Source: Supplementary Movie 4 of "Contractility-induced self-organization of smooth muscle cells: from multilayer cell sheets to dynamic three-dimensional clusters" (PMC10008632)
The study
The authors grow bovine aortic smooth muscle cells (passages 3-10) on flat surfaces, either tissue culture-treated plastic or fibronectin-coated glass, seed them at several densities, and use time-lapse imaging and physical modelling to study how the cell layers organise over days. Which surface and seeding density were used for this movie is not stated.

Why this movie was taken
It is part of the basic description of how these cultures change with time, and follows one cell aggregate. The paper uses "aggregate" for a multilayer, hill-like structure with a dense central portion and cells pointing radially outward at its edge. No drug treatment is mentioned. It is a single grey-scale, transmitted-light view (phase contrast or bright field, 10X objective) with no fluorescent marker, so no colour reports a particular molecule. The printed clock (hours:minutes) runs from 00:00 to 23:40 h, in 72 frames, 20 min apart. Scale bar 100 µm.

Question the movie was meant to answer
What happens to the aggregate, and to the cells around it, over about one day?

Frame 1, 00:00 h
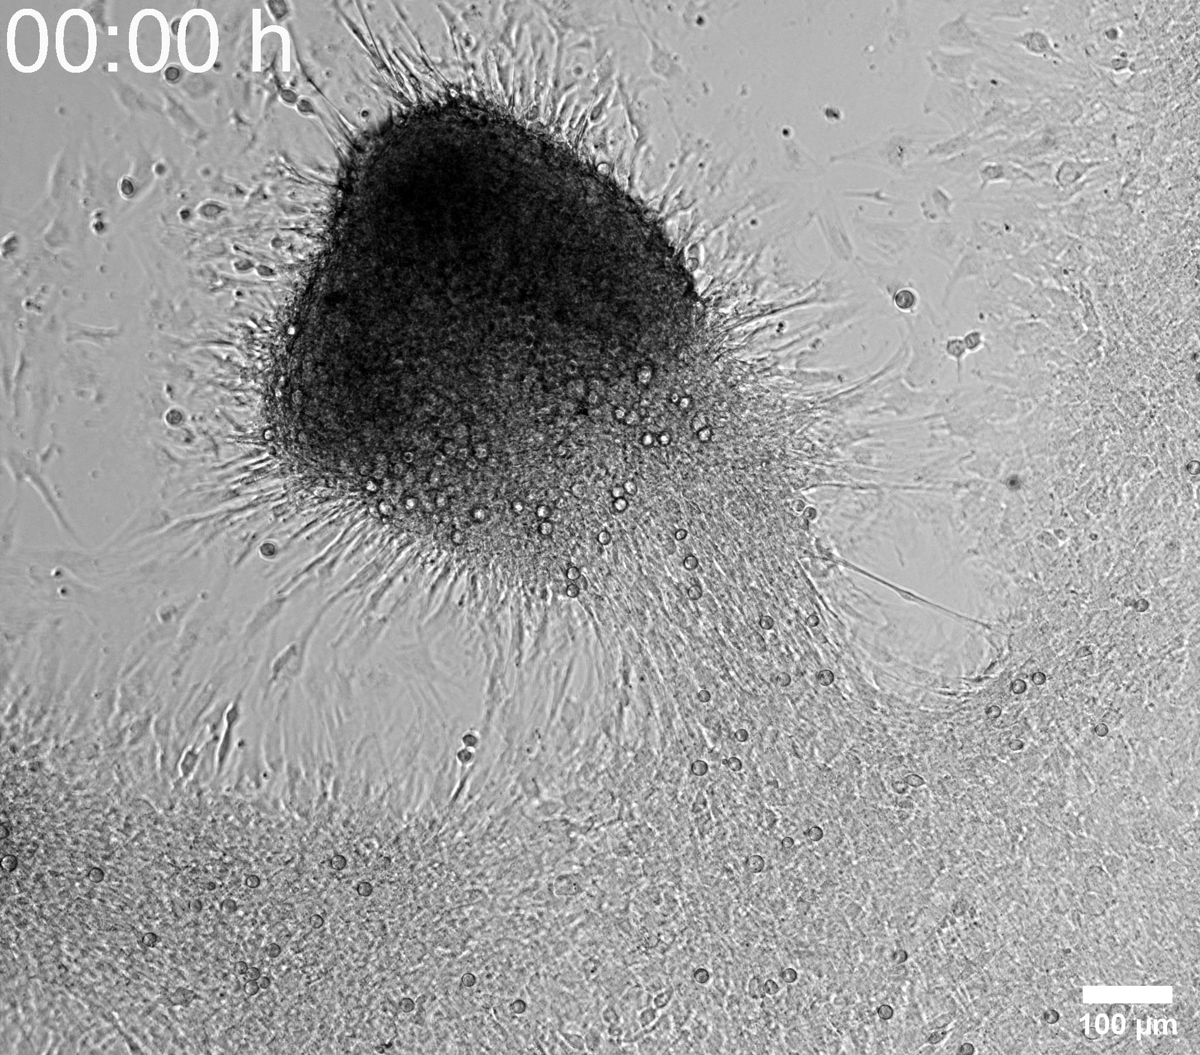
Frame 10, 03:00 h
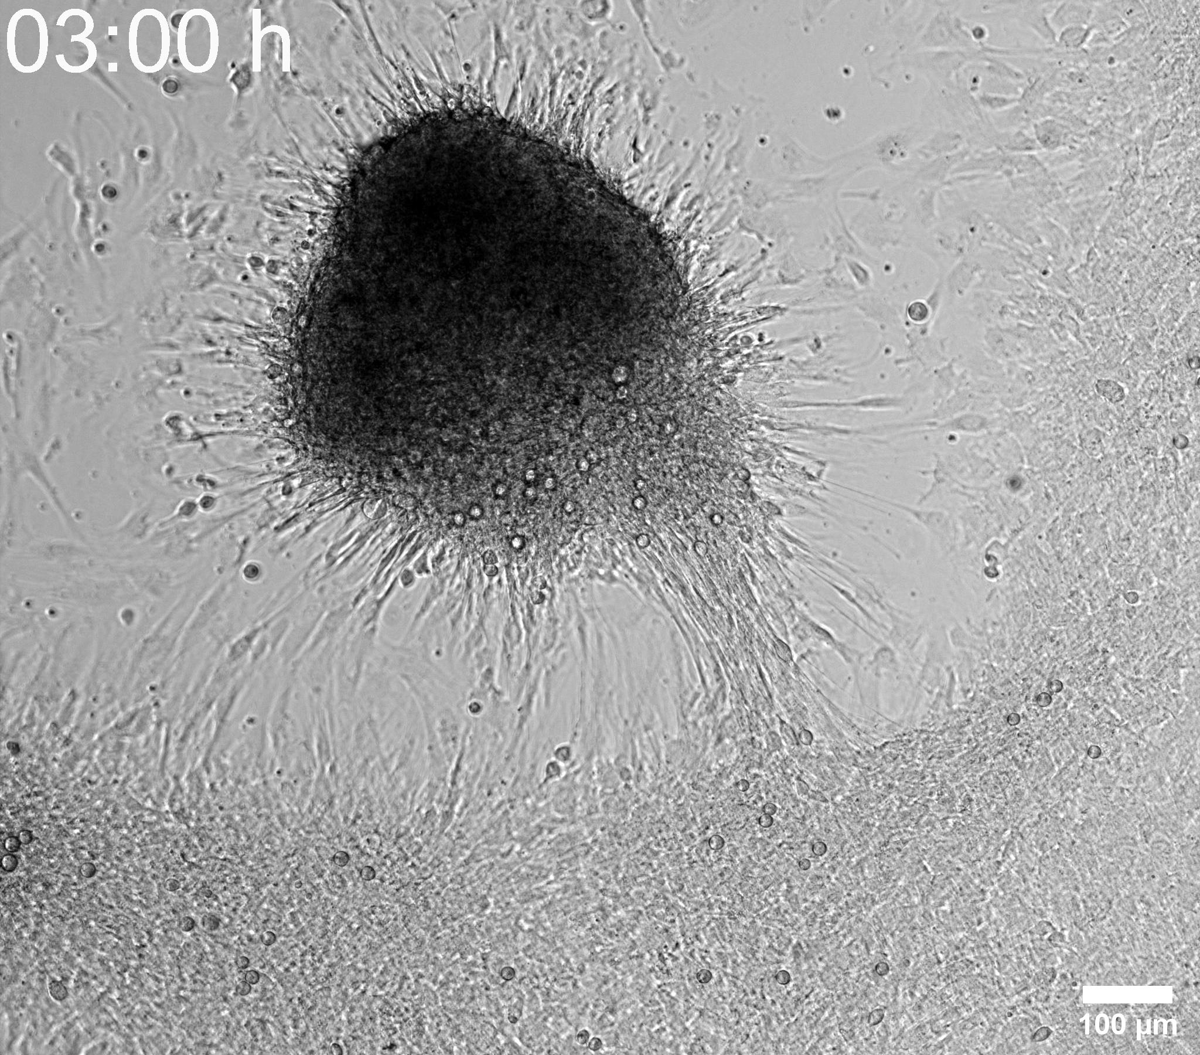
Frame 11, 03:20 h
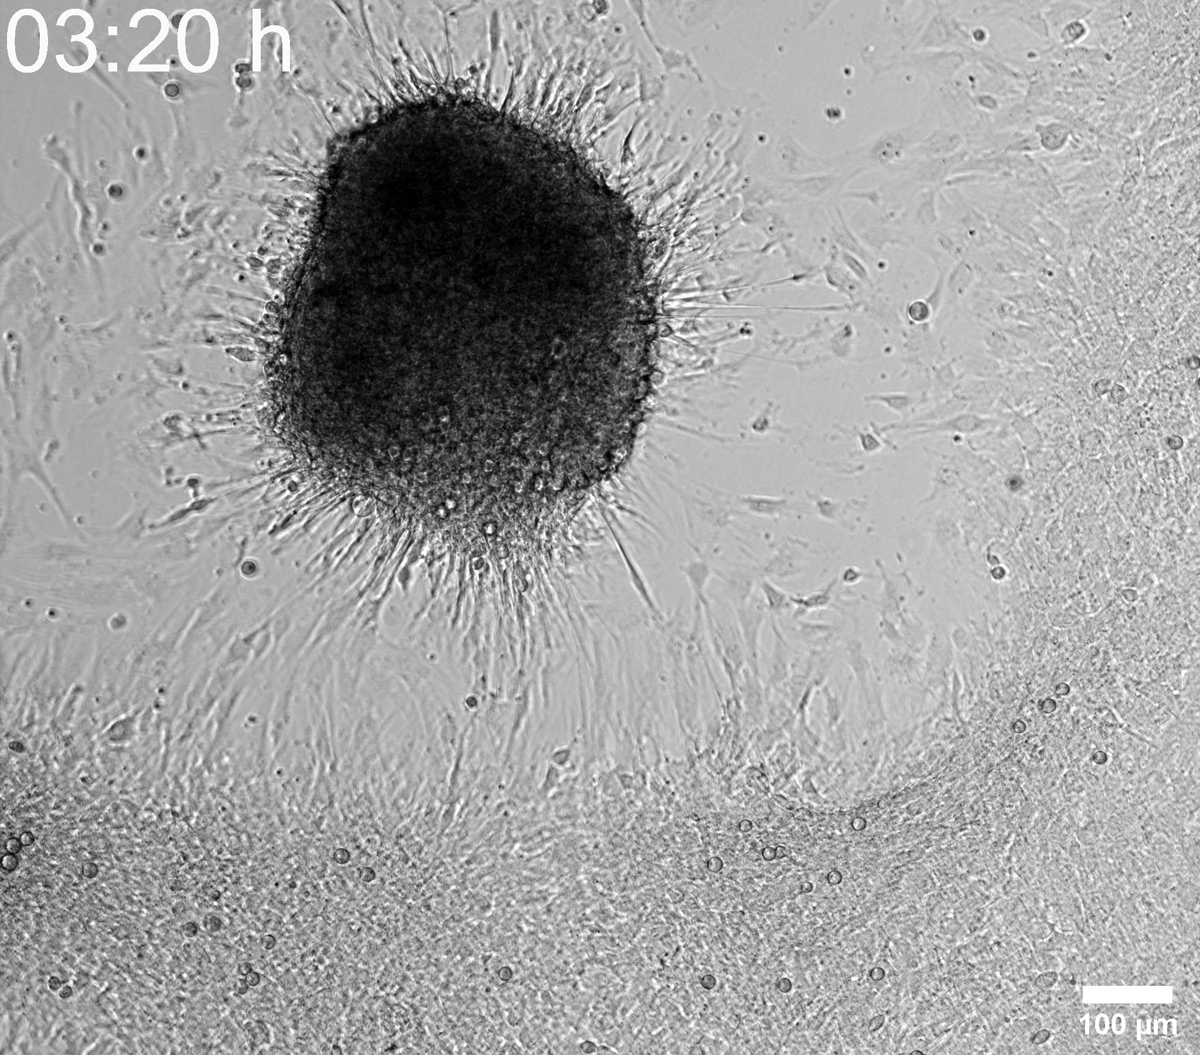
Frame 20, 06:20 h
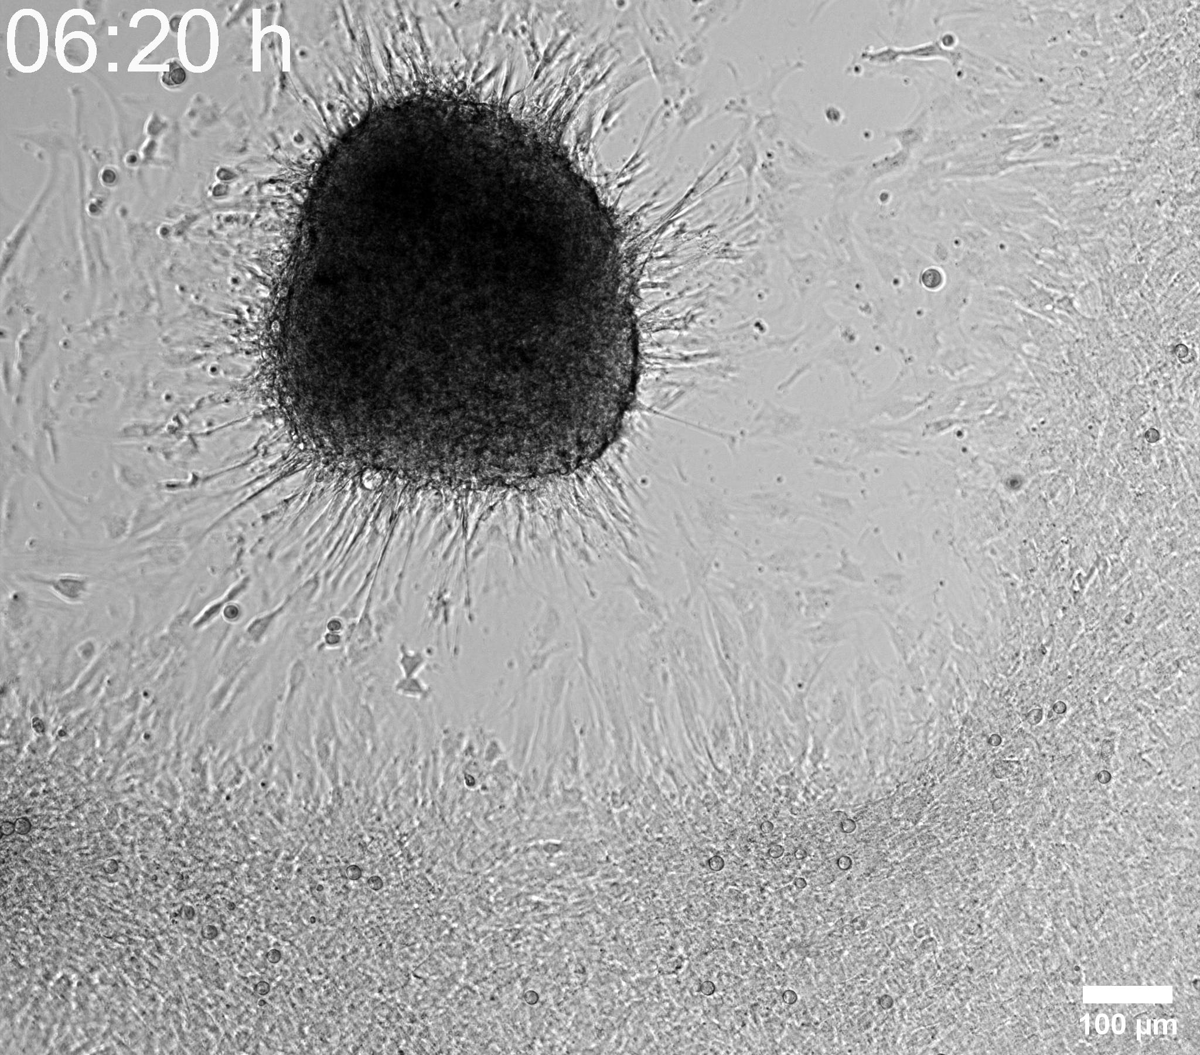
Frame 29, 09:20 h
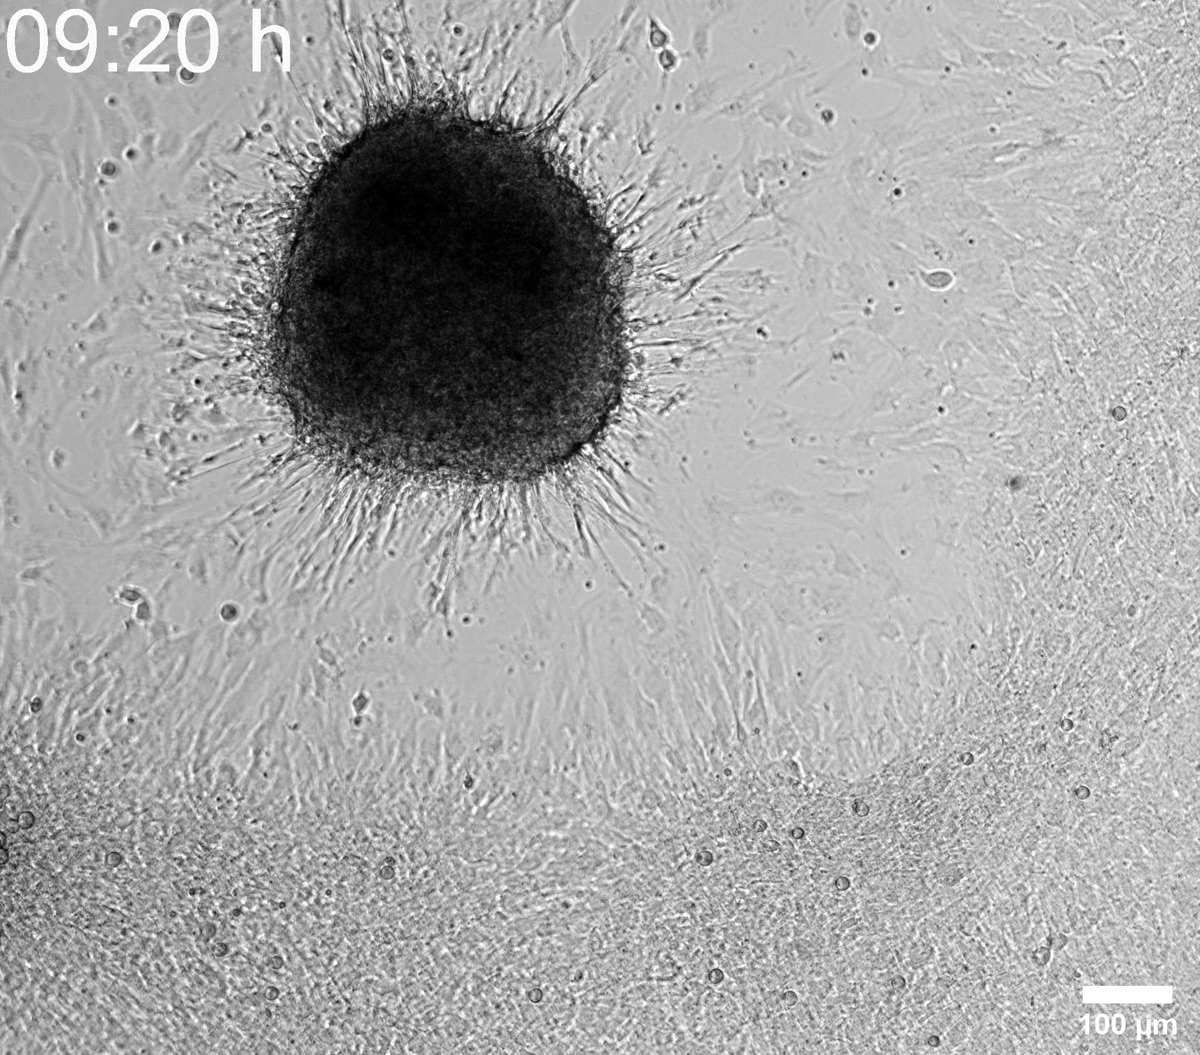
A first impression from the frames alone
A multicellular bridge ruptures within 20 min and both tissues recoil: an unprovoked tissue fracture. Seen: the thinned bridge is intact at 03:00 and gone at 03:20. The mound's bridge side has pulled in by roughly 110-150 µm, the sheet edge has sprung back into a dense band, and the mound's far flank has shifted outward. Established: smooth muscle cells crawl much more slowly than this. Inference: the culture stored enough tension to break itself, so the break acts as a natural version of a laser cut and reports prestress in both mound and sheet. The background mentions aggregates but not rupture.

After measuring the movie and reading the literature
Cell mound tears free and tissue recoils
A mound of muscle cells, tied to the surrounding cell layer by a thinning strap of tissue, breaks free between two consecutive pictures and springs back, which is the event the authors filmed and named this movie for.

Three tests the first reader's interpretation needs cannot be run here: no myosin inhibitor before the break, no frames fast enough for recoil speed, no view of the failure plane. Recoil on both sides rests on one event, and in the one other event tested (Movie 1) the sheet side could not be confirmed.

The observation itself holds. A dark mound of aortic smooth muscle cells is joined to the surrounding multilayer by a lighter tail. Over three hours on the movie clock the tail narrows from 262 to about 135 um. It is there in frame 10 and gone in frame 11, the largest change in the movie, 2.64 times the local median against 1.31 for the next.

The mound's outer edge on the bridge side pulls in by 26-117 um depending on direction and threshold, and low thresholds shrink or reverse this on some rays. The far flank moves outward 10-29 um at every threshold. The sheet near the junction shifts the other way by tens of um, falling to about 10 um further away, but the matches are weak. The reader's 110-150 um is at or above the top of the range. Far landmarks do not jump, so a knock is unlikely.

Abrupt detachment within one interval recurs in 2 of 5 other movies opened (Movies 1 and 2) and is not seen in Movies 3, 5 and 6.

Best explanation: contraction sheds attachments one by one until the last strap carries the load and fails. Tension release is supported by the movement; its actomyosin origin is inferred, with general support from the authors' blebbistatin result. A 'natural laser cut' that reports prestress is not supported.

This is not new. The movie is titled for the tear-off, the text makes it step three of cluster formation, and Supplementary Fig S4 prints frames from either side of the break, saying the aggregate balls up after losing its last bundle of cell-substrate adhesion. Fig 2 already treats sheet opening as fracture with elastic recoil. The nearest other paper opened, PMC13370384, finds that less contractility means fewer contact ruptures in stretched epithelium.

What is left is small: an approximate, single-event sheet recoil, and whether the strap failed in the tissue or at the substrate. Flat cells in the footprint fit the former but may have been there before. Finally, Fig S4's times run at half the movie clock, and Movie 2 has a similar mismatch with Fig 2a, so the interval may be 10 rather than 20 minutes.

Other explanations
1) Stage knock, medium change, dropped frames or splice: against, far sheet and lower-left sheet do not jump. A gentle fluid pulse or an unlabelled gap in the frames cannot be excluded; about 5%.
2) Crawling rather than recoil: against, up to about 110 um in one interval with 1-11 um sheet motion before and after; about 2%.
3) Pure substrate peeling, the authors' wording: for, the mound rounds up and its edge folds; against as the only process, the nearby sheet shifts the other way and cells remain in the footprint. Pure form about 30%; this concerns the failure plane and is compatible with the main explanation.
4) Cell death weakening the strap: no marker; cannot tell, about 5%.

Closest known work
PMC10008632 (opened): same movie, same event, same contractility-versus-adhesion explanation. Left as new: only the approximate size of the opposite sheet shift in one event, and the open question of where the strap fails.
PMC13370384 (opened, passages): reducing contractility with 10 uM blebbistatin lowers cell-cell contact rupture. Same: contractile tension favours rupture. Differs: MDCK islands under an imposed 38% stretch, no spontaneous break.
PMC11285874 (not opened): flows in adherent aggregates; no rupture in the opening of its abstract.
From memory and not found by the searches, leads only: necking and failure of constrained microtissues; active wetting of epithelia.

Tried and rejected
Stage jump, splice and drift tests negative. Fine-window PIV lost the sheet during the event. Single-axis dark-edge position did not show recoil, because the bridge is lighter than the threshold. Threshold scan: low thresholds shrink or reverse the retraction on some rays. Template-size scan: near-junction sheet values stay at tens of um but with weak correlation. Sheet recoil in Movie 1 not confirmed. Movie 6 spike is not a tear. Movie 1 spike at 38->39 is a brightness change. 150 um not reproduced.

